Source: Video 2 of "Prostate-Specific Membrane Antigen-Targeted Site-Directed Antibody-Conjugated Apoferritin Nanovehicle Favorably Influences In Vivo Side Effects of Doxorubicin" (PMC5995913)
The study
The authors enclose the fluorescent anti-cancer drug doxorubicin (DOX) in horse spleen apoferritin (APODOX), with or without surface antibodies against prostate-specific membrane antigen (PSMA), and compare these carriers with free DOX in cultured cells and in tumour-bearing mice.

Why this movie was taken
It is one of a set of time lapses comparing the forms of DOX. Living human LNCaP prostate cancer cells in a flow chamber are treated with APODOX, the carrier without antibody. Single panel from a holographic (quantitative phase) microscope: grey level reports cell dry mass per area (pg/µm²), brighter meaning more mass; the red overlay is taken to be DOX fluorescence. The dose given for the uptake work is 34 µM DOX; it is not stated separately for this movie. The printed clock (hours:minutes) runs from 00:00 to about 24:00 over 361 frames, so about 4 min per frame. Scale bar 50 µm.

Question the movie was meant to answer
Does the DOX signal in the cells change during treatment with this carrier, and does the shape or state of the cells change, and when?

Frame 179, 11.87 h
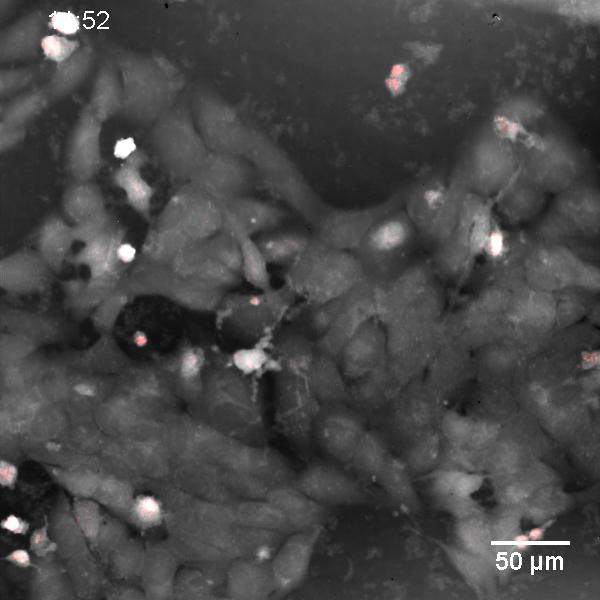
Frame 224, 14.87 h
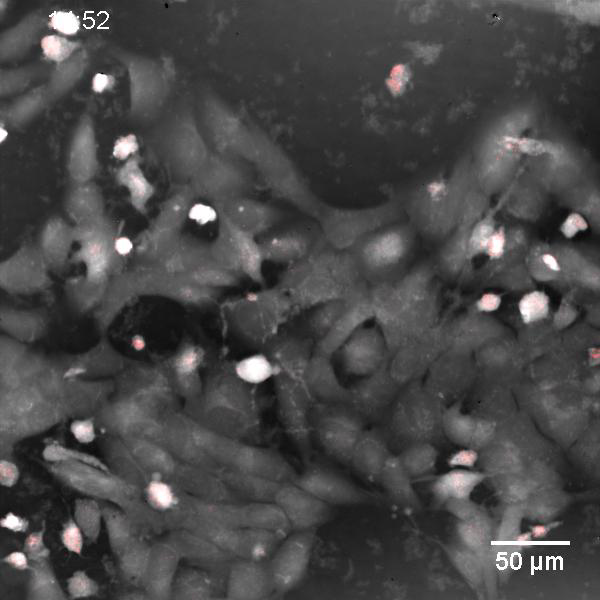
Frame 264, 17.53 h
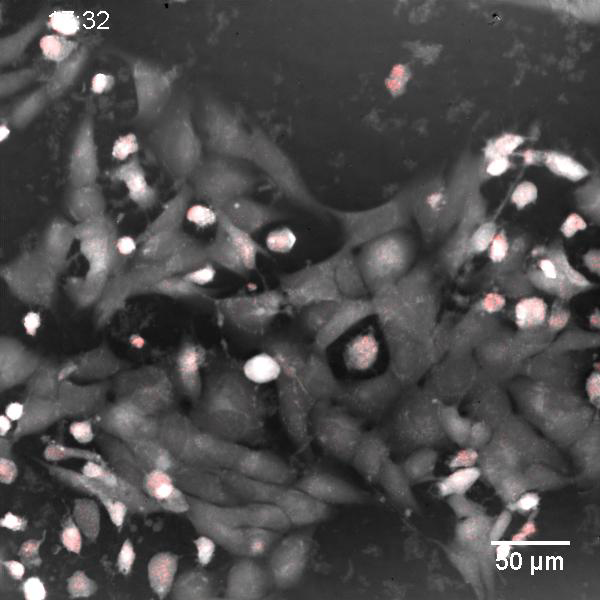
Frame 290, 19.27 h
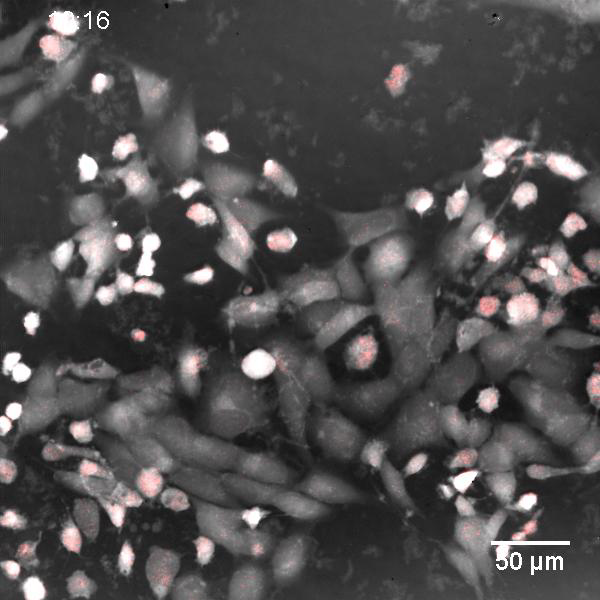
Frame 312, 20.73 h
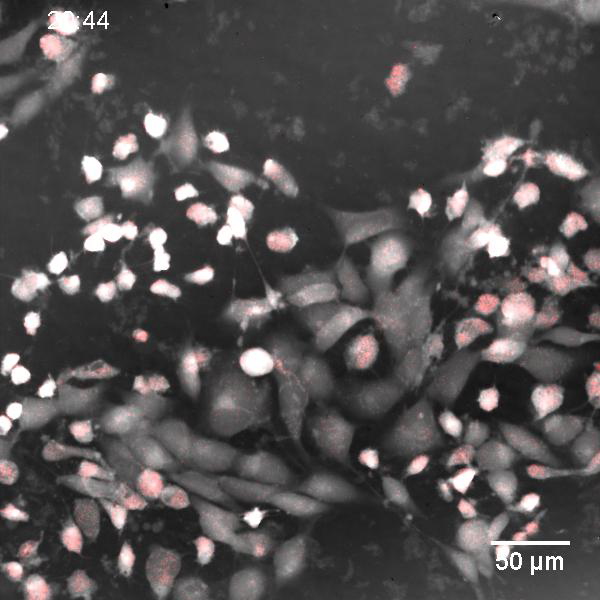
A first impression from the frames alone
A retracted, faintly DOX-positive cell seems to stay alive about 11-12 h, spreads again, then collapses a second time. Seen: this cell pulls away from its neighbours by about 09:52, shrinks and gains faint DOX signal. It then stays irregular and of middling density rather than becoming a saturating ball. At the same place it looks broader at about 20:32-20:44, when neighbours have cleared, and becomes a dense smooth ball between about 21:12 and 21:56. Inference: detachment and visible drug did not mean death here. The cell may have been stalled, or tried to recover and re-adhere, before real execution. This weakens Note 4's reading that retraction plus DOX marks a casualty. A second cell moving onto the first is possible.

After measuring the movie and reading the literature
A shrunken drug-stained cancer cell re-spreads, then collapses
Of 29 drug-stained bodies followed in one movie of treated prostate cancer cells, one that had contracted away from its neighbours visibly spread out again to about 1.4-1.9 times its area before collapsing into a dense ball, so its first shrinking was probably not yet its death, although no death marker was imaged.

Two things come first. No death reporter, exclusion dye or nuclear label was imaged, so I cannot show that this cell was alive while compact, or that it was one cell rather than two. And the behaviour is rare: among 29 drug-positive bodies followed from 16 to 23 h, one clearly re-spread and then collapsed.

What is seen in that one body is robust. In a sheet of prostate cancer cells exposed to ferritin-enclosed doxorubicin, a contracted cell in the upper left is followed frame by frame from 9.6 h. Its outline overlaps itself by at least 77% between frames at four thresholds, and no other body is seen entering. It covers about 500-580 µm² until 17.5 h, widens to about 880 µm² by 20 h, and shrinks to about 380 µm² by 22.5 h, when nearly half its pixels are saturated. The re-spreading factor is 1.4-1.9, depending on threshold and baseline. While compact it already shows drug signal well above the flat sheet, though no more than other contracted bodies.

The first reading needs correcting. The cell was compact by about 3.3 h and gaps opened slowly. Threads still crossed the gap, so it was not fully detached. Spreading began before most of its surroundings cleared. Its final collapse was not unusually slow (56 min; median of 15 sites 44 min).

The best account is a living cell that contracted without committing to death, re-spread, and died with the sheet. Viability is inferred from ordered re-spreading. Blebbing and fragmentation were not seen in the compact phase, so true apoptosis followed by recovery is not indicated. The strongest measurement against a single ordinary cell is its mass proxy, about 2.5 times the median. It could be a large cell or two superposed. The apparent mass gain is partly optical, since it jumps when a neighbour collapses.

The related cell in this movie was a mitotic ball with apparently failed division. The other four movies showed no clear repeat, but not every track was viewed.

The paper gives only onset times and mean fluorescence (Fig. 1; text; supplement). Viable, reversible rounding under a drug is already published, as is re-spreading after rounding. What remains is one single-cell example, and a modest caution: shrinkage with visible drug does not by itself date a death. A caspase reporter, an exclusion dye and a nuclear label would decide it.

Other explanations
1. Two superposed cells, compact over flat. For: high mass proxy; bright core with broad smooth lamella at f300-306. Against: no arrival, overlap never below 0.77, lamella grows from the body, one final ball. Not testable without a nuclear label. About 0.15-0.2. 
2. Mask or phase-halo artefact. For: area and mass step with a neighbour's collapse at f173; ratio depends on baseline and threshold (1.4-1.9). Against: growth at all four thresholds and visible by eye. Under 0.05 for shape; likely for part of the mass gain. 
3. Dead body relaxing or swelling, as in the free-DOX movie. Against: angular processes, then active compaction. About 0.05. 
4. True apoptosis reversed (anastasis). Against: no blebbing or fragmentation seen in the compact phase; drug removal not shown. Untested. About 0.05. 
5. Post-mitotic re-spreading. A nearby ball with apparently failed division did this, but the target shows no saturating ball from about 3 h to 20 h. About 0.05; an earlier failed division could explain its size.

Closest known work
NEAREST OPENED: PMC11187114: mdivi-1 rounds and detaches viable MCF-7 and MDA-MB-231 cells, which re-attach on re-seeding and are detached again by the drug. Same: rounding under a drug is not death and is reversible. Differs: drug, cell line, population assay, full detachment. 
PMC10165398 (opened): HeLa cells losing adhesion actively round, leave retraction fibres, stay viable and can re-spread. Same: contraction with fibres, then spreading. Differs: Accutase, minutes. 
PMC6170572 (opened): anastasis review; shrinkage and blebbing reverse after the inducer is washed out. Differs: markers used and stimulus removed. 
PMC7073004 (opened): review saying anastasis and dormancy are often misread as death. 
Not opened: PMC5431940, PMC3006339. 
LEFT AS NEW: only the single-cell sequence (contract, hold, re-spread, collapse) with drug-carrier signal in the cell; one example. No paper found that tracks it, within ten searches.

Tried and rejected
Late ball is a different cell: not supported; superposition from the start not excluded. General recovery of contracted drug-positive cells: rejected, 1 of 29; the ringed cell near (363,350) stayed at x1.01 or less. Real mass doubling: not claimed. Spreading caused by neighbour clearance: poor timing. Late red rise as uptake: rejected after about f346. Unusually slow final collapse: rejected, 56 min against a median of 44 min over 15 sites, range 12-176. The 1.75x figure as a firm value: replaced by 1.4-1.9. Detector for repeats: noisy; inspected hits were mitotic, swelling, merged, sheet or debris.

